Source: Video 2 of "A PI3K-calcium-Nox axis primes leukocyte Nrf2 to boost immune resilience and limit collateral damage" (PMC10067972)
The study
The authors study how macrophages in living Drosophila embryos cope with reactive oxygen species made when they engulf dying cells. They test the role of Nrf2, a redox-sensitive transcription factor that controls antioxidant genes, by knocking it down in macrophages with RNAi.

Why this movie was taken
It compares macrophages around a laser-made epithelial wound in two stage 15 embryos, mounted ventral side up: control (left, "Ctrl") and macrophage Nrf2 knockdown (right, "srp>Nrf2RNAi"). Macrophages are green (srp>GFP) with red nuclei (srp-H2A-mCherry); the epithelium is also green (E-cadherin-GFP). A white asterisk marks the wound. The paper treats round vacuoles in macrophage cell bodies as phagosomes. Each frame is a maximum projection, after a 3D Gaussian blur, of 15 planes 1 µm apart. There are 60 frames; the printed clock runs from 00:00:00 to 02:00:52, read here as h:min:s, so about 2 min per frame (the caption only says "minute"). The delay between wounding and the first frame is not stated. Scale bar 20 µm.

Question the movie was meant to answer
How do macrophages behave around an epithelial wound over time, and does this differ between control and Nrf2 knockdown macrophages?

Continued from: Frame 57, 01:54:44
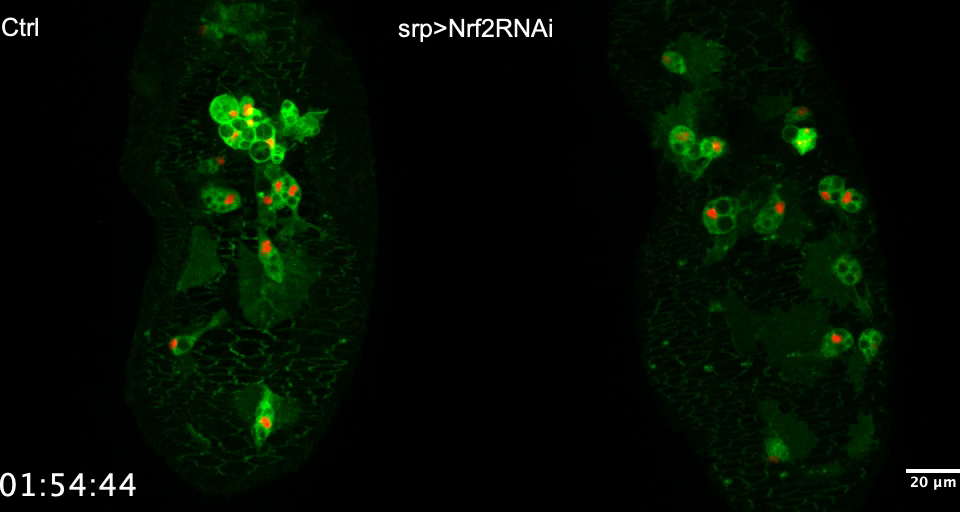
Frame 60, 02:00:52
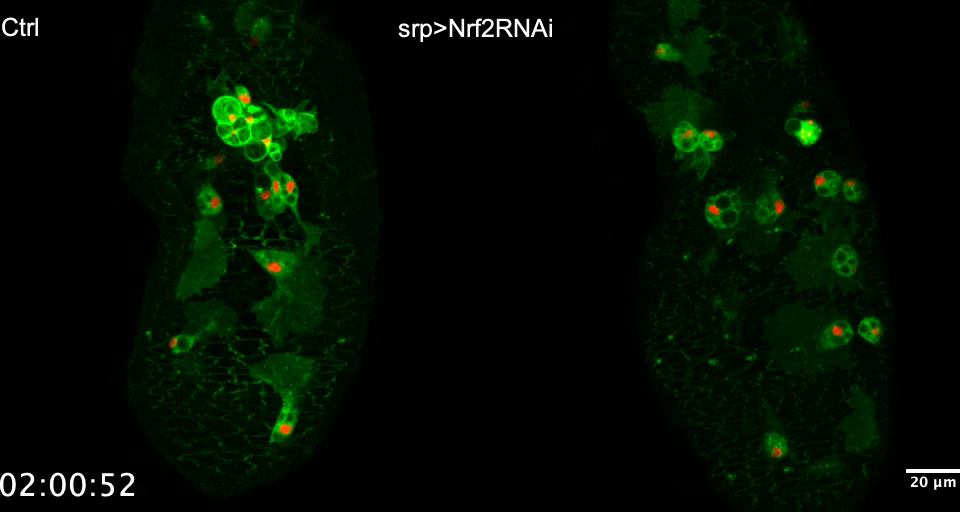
Control macrophages at the end of the movie are still testing direction, with the front building independently of the body. The central macrophage gives up its recent advance: its nucleus slips about 8 µm back from the wound, mostly within 4 min, as the spindle broadens into a wedge, probably because its front adhesions failed. The most posterior one loses its side sheets, then fans out a wound-facing lamella on a narrow neck while its body moves backward, then sideways. The small lateral cell flares its process into a sheet without moving. The lateral group re-extends its rear process, so the earlier withdrawal was temporary. A nucleus-free sheet nearby now joins a vacuolated macrophage, so it may be that cell's lamella rather than one from a hidden body.

Knockdown macrophages mostly drift. A posterior one loses its broad lamella within about 2 min and stays compact; the edge pair exchanges loops for short processes. The bright cell ends with its chromatin still in pieces and its phagosome still beside it, uncleared. Whether the epithelium has sealed is unclear. Nrf2 loss permits protrusion and movement here, but one embryo per genotype cannot settle whether it caused this death or weakens recruitment.

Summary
*Drosophila* macrophages crawl on thin lamellipodia, clear dying cells and move to damaged epithelium. Macrophages already border both wounds at 00:00:00, so their first response was probably missed. In the control, edge cells bridge the gap by 00:22:32 while others advance in bursts. By 01:01:27, vacuole-filled macrophages are packed over most of the opening. The cluster is still there at 02:00:52, its cells reshaping lobes and vacuoles, while macrophages outside it repeatedly polarise, stall or back off.

Nrf2-knockdown macrophages also move and extend processes. One leaves the margin by 00:14:20 and covers about 55 µm by 00:22:32; another migrates about 15 µm toward the wound by 01:01:27. A third closes a cup around a presumed corpse by 00:22:32, brightens and compacts, and from about 00:34:49 its nucleus breaks into pieces that remain at 02:00:52. No comparable central mass forms.

The flanking epithelium draws together in both embryos, by roughly 30 µm in control and 20 µm in knockdown, so wound closure explains part of the gap's loss and carries cells inward. Whether either wound seals is not visible.

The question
The movie answers this partly. Visible nuclei within 30 µm of the control wound rise from about 4 in the first 20 min to about 9; the knockdown starts with about 7 and stays there. Control macrophages thus accumulate and pack in (01:01:27, 02:00:52), while knockdown macrophages stay around the margin or leave (00:22:32, 01:34:14). The ability to move, protrude or form a phagocytic cup is not lost.

The second difference is death. One knockdown macrophage fragments its nucleus after uptake (00:40:58 onward), and no control nucleus at the wound does. The authors' close-up marks it as nuclear fragmentation suggestive of apoptosis and attributes it to sensitivity to reactive oxygen species. That fits lost Nrf2 protection, but one cell in one embryo, with no redox or death reporter here, cannot establish the cause. An unknown delay after wounding, possibly unequal wounds, drift and cells changing depth also limit the comparison.

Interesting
1. Uptake precedes death in the knockdown cell by about 15 min, and its phagosome persists to the end. Corpse-derived oxidants may overwhelm a cell lacking Nrf2. The order is fairly certain; the cause is a guess, since it could already have been dying when it brightened. Test: image redox and caspase reporters together, count fragmented nuclei per corpse eaten, and restore Nrf2 or add antioxidant enzymes.

2. Control macrophages separate spreading from travel. Near 01:54:44 a sheet spreads before the nucleus advances, and by 02:00:52 the nucleus has slipped back. Adhesion or rear contraction may limit travel. The sequence is fairly certain, the mechanism a guess. Test: image actin, myosin and adhesion reporters, and perturb contraction.

3. Large vacuoles persist in both genotypes, crowding or bending nuclei. Slow phagosome processing could hinder movement; in other embryos, excess uncleared apoptotic cells impair macrophage wound responses even without being engulfed [PMC6516643], so corpse signals could also act. Persistence is fairly certain, the burden speculative. Test: track corpse and acidification reporters against speed, and vary corpse load.

